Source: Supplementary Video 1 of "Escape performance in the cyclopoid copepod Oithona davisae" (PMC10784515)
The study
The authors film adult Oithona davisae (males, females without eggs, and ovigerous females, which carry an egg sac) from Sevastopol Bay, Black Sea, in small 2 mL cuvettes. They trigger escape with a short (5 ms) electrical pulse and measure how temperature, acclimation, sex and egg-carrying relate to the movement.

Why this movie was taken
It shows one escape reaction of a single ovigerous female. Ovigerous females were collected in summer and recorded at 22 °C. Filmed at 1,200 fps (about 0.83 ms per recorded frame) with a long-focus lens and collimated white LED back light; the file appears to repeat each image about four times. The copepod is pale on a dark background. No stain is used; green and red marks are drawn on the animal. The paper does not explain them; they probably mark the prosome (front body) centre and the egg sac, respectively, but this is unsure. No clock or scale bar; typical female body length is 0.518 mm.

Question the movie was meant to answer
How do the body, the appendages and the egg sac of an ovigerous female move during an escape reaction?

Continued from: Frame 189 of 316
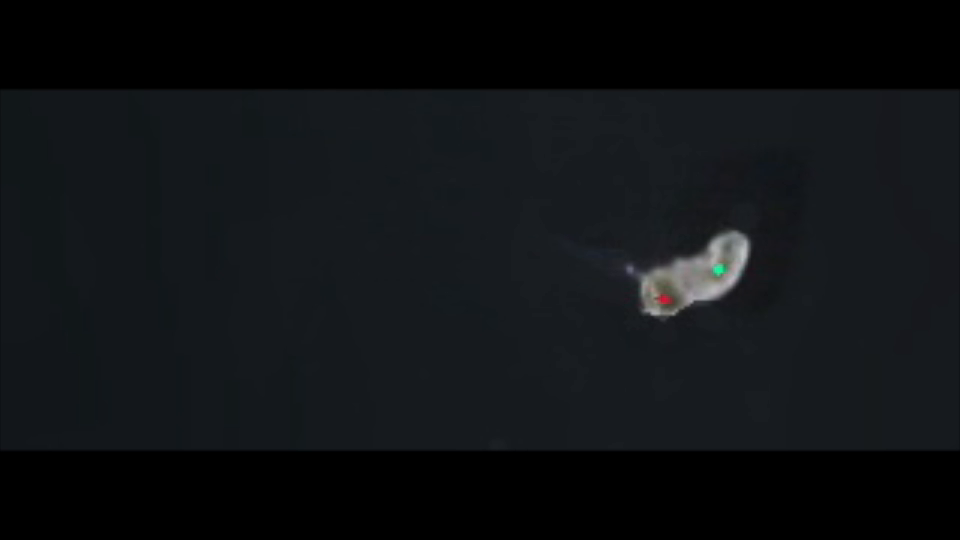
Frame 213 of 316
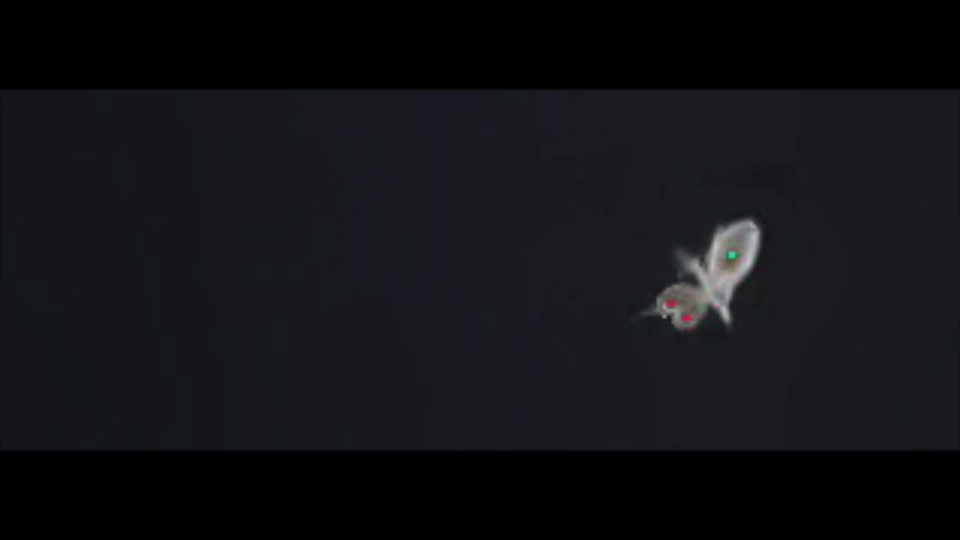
The female resets her swimming legs and starts another power stroke, while probably rolling about her long axis. The leg bundle lifts off the rear body and lies against the ventral prosome within about 1.7 ms. A slim process then peels away. By the end, fringed processes stand out on both sides of the rear prosome, one reaching back past its junction with the urosome. Left and right legs seen more face-on would explain this, and the prosome's more symmetrical outline fits a roll, though legs of different pairs remain possible.

The prosome creeps forward at only about 10–20 mm/s, assuming typical size, so thrust has not yet clearly overcome drag and the brood's load. This stroke starts about 9 ms after the last, so the rhythm persists.

The brood first closes on the prosome, then nearly stops as their gap widens and the urosome swings back. It now shows two notched, separately marked lobes with the urosome's setae apart, which makes paired sacs likely.

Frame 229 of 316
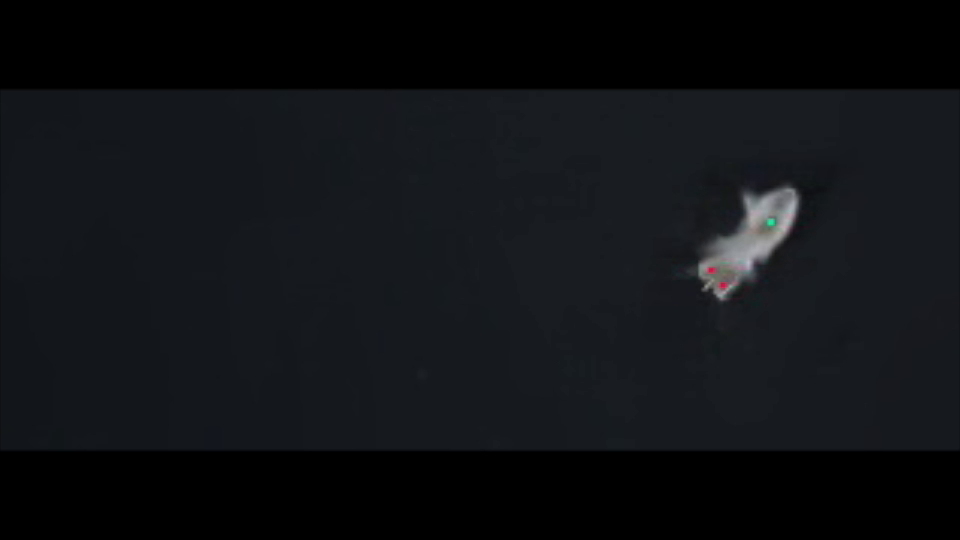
The female carries the power stroke forward along her leg pairs and again pulls away from the stall, now towing the brood. The prosome speeds up from roughly 25 to 50–60 mm/s within about 3.3 ms, assuming typical size. The slim rear process opposite the sweeping legs keeps its tip almost fixed in the water while the body advances, then disappears against the body. This fits the other leg of a rear pair gripping the water by drag, and supports the roll. A process farther forward stands out and sweeps back, and another then appears near the head, as expected for back-to-front firing, although an antennule is possible there.

She tips down slightly and straightens. The brood lags until its gap to the prosome is about a tenth wider, then surges faster than the prosome and closes it again. Tension in the attachment, the straightening joint and flow drawn along by the body could all contribute. Both lobes move together, supporting paired sacs.

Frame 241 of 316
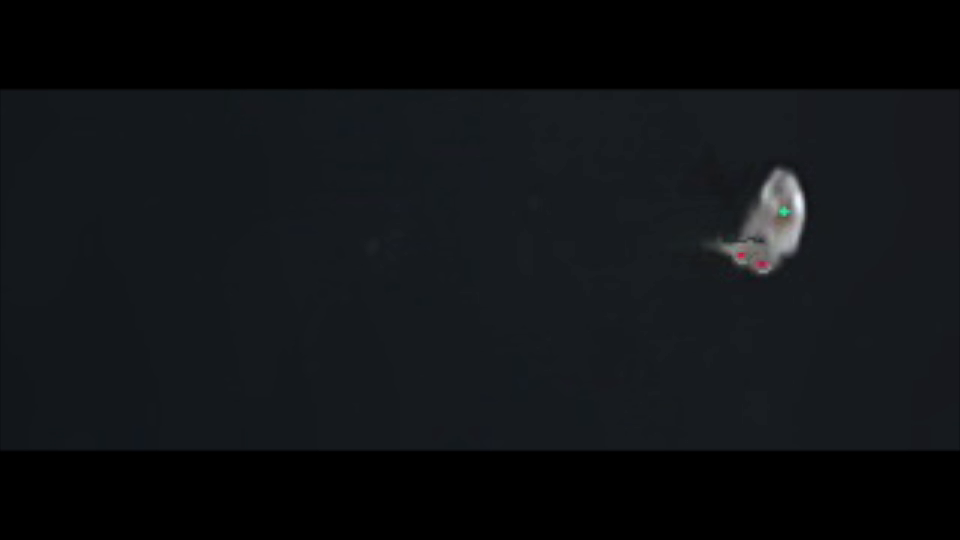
The female ends this power stroke and folds ventrally again, losing most of her drive within about 2.5 ms. The process near the head sweeps back and vanishes against the body by mid-interval, so it was probably the foremost leg pair finishing the sequence. The prosome then slows from roughly 40 to 15 mm/s, assuming typical size. This stroke was weaker than earlier ones in projected speed, but motion out of the image plane after the roll could hide some speed.

The prosome pitches almost upright while the urosome's setae point toward the leg side. Bending is clear before the broad leg bundle begins to separate from the urosome, again favouring active flexion or rear-body momentum as the starter and leg recovery as a later addition.

The brood moves nearly twice as fast as the prosome before also slowing, closing their gap by about a quarter. Its two lobes merge and then reappear, as paired sacs would if they overlapped while the rear body turned.

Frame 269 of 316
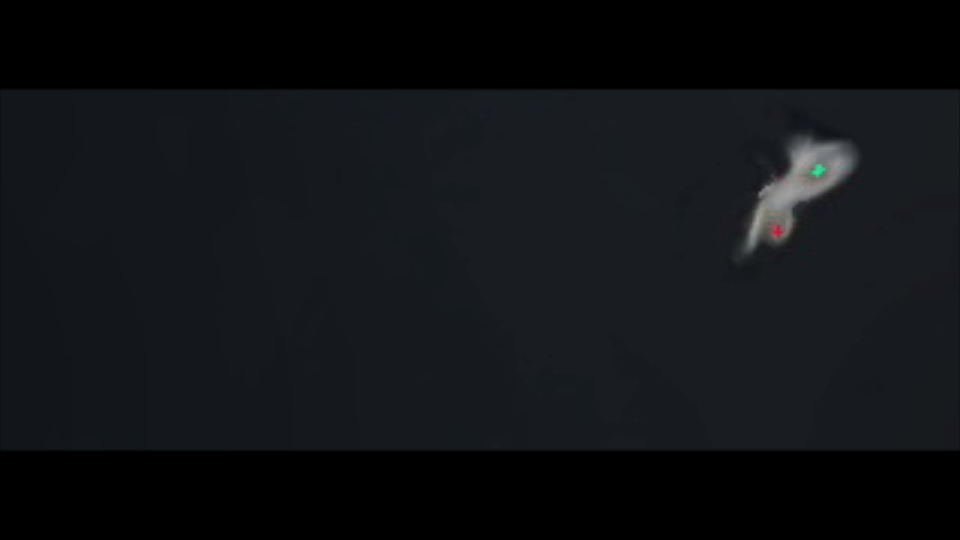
The female resets her legs and launches another back-to-front power stroke, about 10 ms after the last began. The leg bundle swings against the prosome in about 1 ms, then a small process peels from its rear ventral side and widens into a fringed paddle. That paddle folds against the rear body before another broad process flares near the head, probably a front leg pair, although an antennule is possible. A slim process on the opposite rear side of the prosome holds its place through the reset, so it may be a folded antennule rather than a beating leg.

The prosome creeps at roughly 10 mm/s until the rear paddle sweeps, then moves at about 40–50 and finally 75–85 mm/s, assuming typical size. The previous stroke's low projected speed was therefore not a steady decline from fatigue.

As the body unfolds, the brood first shifts slightly rearward and its gap to the prosome widens by about a third; it then matches the prosome's speed under tow. Two lobes briefly flank the urosome, with its setae between them, the strongest support yet for paired sacs. They then merge into one lobe beside the urosome, so she is probably rolling back toward side view.

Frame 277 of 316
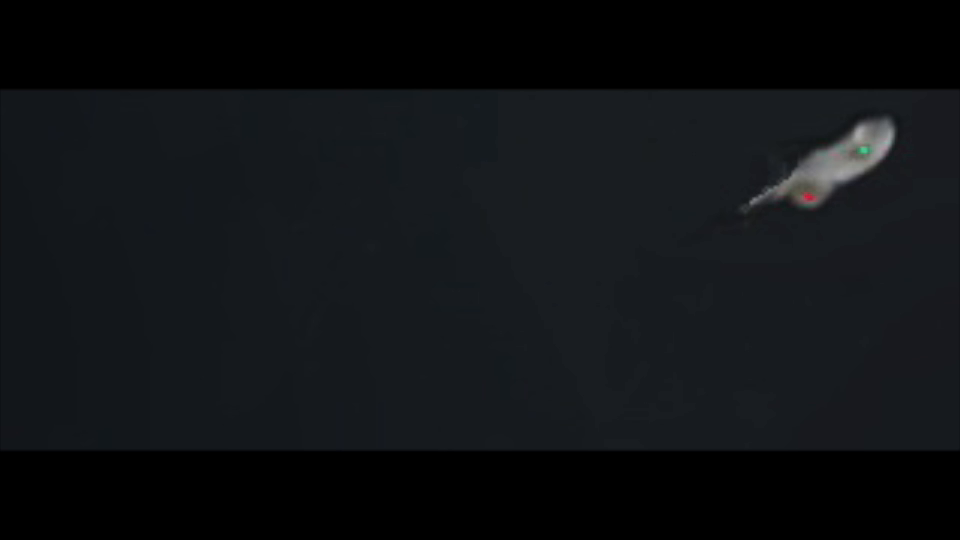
The female completes this power stroke and then loses drive, ending in an almost straight, streamlined posture. The broad process that flared near the head sweeps rearward within 0.83 ms, leaving only a hump on the ventral rear prosome. Its outer edge slips slightly back through the water as the body advances, favouring a front leg pair over an antennule. By the end the hump has flattened, with faint fringes along the rear body, as expected of tucked legs.

The prosome surges at about 120–140 mm/s, assuming typical size, then falls to roughly 40–60 mm/s. The peak matches her best earlier strokes, so she still shows no clear fatigue, and viscous drag again brakes her almost at once.

The urosome swings up into line with the prosome, probably through leg torque, active extension or both. The brood lags slightly, then outpaces the slowing prosome and cancels the widened gap. It now sits as one lobe opposite the legs, supporting a return to side view.

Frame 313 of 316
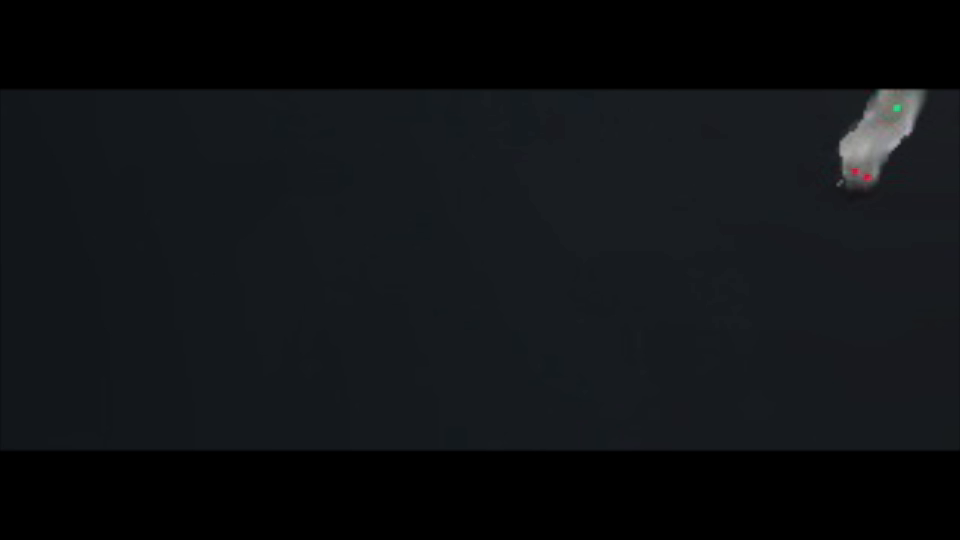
The female completes another fold and leg reset, then starts a further power stroke that carries her head out of view, so the end of the escape is not recorded. She pitches up and raises her urosome toward the leg side while the legs still thicken the rear body; only then does the bundle separate from the brood and urosome. The fold thus again begins before leg recovery, so active flexion or rear-body momentum probably starts it. The prosome slows from about 20 mm/s almost to a stop, assuming typical size.

She then reaches about 40–60 mm/s as a process stands out near the head, either a front leg pair or an antennule, and the urosome flips from pointing toward the leg side to trailing within about 0.8 ms. The legs finally bulk against the rear body.

The brood first moves two to four times faster than the prosome, closing the gap by about a quarter. It then stalls and shifts slightly rearward as the joint opens, and is finally towed. Two lobes separate clearly, with the urosome tip emerging between them, making paired sacs very likely; she has probably rolled again. This is the eighth stroke in view, starting perhaps 10–11 ms after the last, about 63 ms into the record.

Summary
The ovigerous female escapes by cycling her swimming legs: pairs appear to sweep rearward from back to front, then return together. Drag brakes her within milliseconds when the paddles fold, so she moves in bursts.

Eight strokes are in view. The first is probably already under way when the movie starts; later ones begin near 7, 15, 24, 32, 42, 52 and 63 ms, about 8–11 ms apart. Prosome speed peaks at roughly 100–140 mm/s in most complete strokes but only about 60 mm/s in the one near 42 ms, if she is of typical size, and falls below about 20 mm/s between strokes.

Each reset comes with a ventral jackknife; each stroke reopens the body. The brood lags, is towed, then closes on the slowing prosome. From about 40 ms she probably rolls, and two lobes make paired egg sacs very likely. She travels about four body lengths in projection, her path steepening, and her head leaves view near 65 ms while she is still beating.

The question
The movie answers partly. Body movement is clear: she alternates between extension (frames 89, 137, 277) and ventral folding with little headway (77, 153, 189, 241). The brood's movement is fairly clear: its gap to the prosome widens early in strokes (169, 269) and narrows as drive fades (153, 241), consistent with a load on a narrow attachment.

Leg action is only partly resolved. Grouped recovery shows before frames 33, 77 and 129, and back-to-front sweeping is best supported in 129–137 and 177, but individual pairs and antennules cannot be followed; at most three leg processes separate at once. The pulse's onset, the escape's end and out-of-plane motion are missing, and without an egg-free female the brood's cost cannot be judged.

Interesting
1. Beating persists for about 65 ms, far beyond a 5 ms pulse. Peak speed shows no steady decline, although the gap between strokes may lengthen from about 8–9 to 10–11 ms, near the limit of the image interval. A central pattern generator may sustain it. The persistence is certain; its source is only probable. Varying pulse length and recording from the nerve cord or leg motor nerves would test this.

2. Ventral folding starts before the leg bundle lifts clear in all seven resets in view. Trunk flexor muscles or rear-body momentum may start it, with leg reaction deepening it. I am fairly confident of the order, not of the cause. Faster side-view filming with tracked joint angles, egg-free females and a hydrodynamic model could separate these causes.

3. She probably rolls, with legs on both sides (213), lobes separating and merging, and a path that changes direction. Uneven left–right strokes or brood drag could cause this, perhaps making escape less predictable. The roll is likely; its cause and benefit are guesses. Two-camera tracking with one sac, both sacs or none removed would test it.

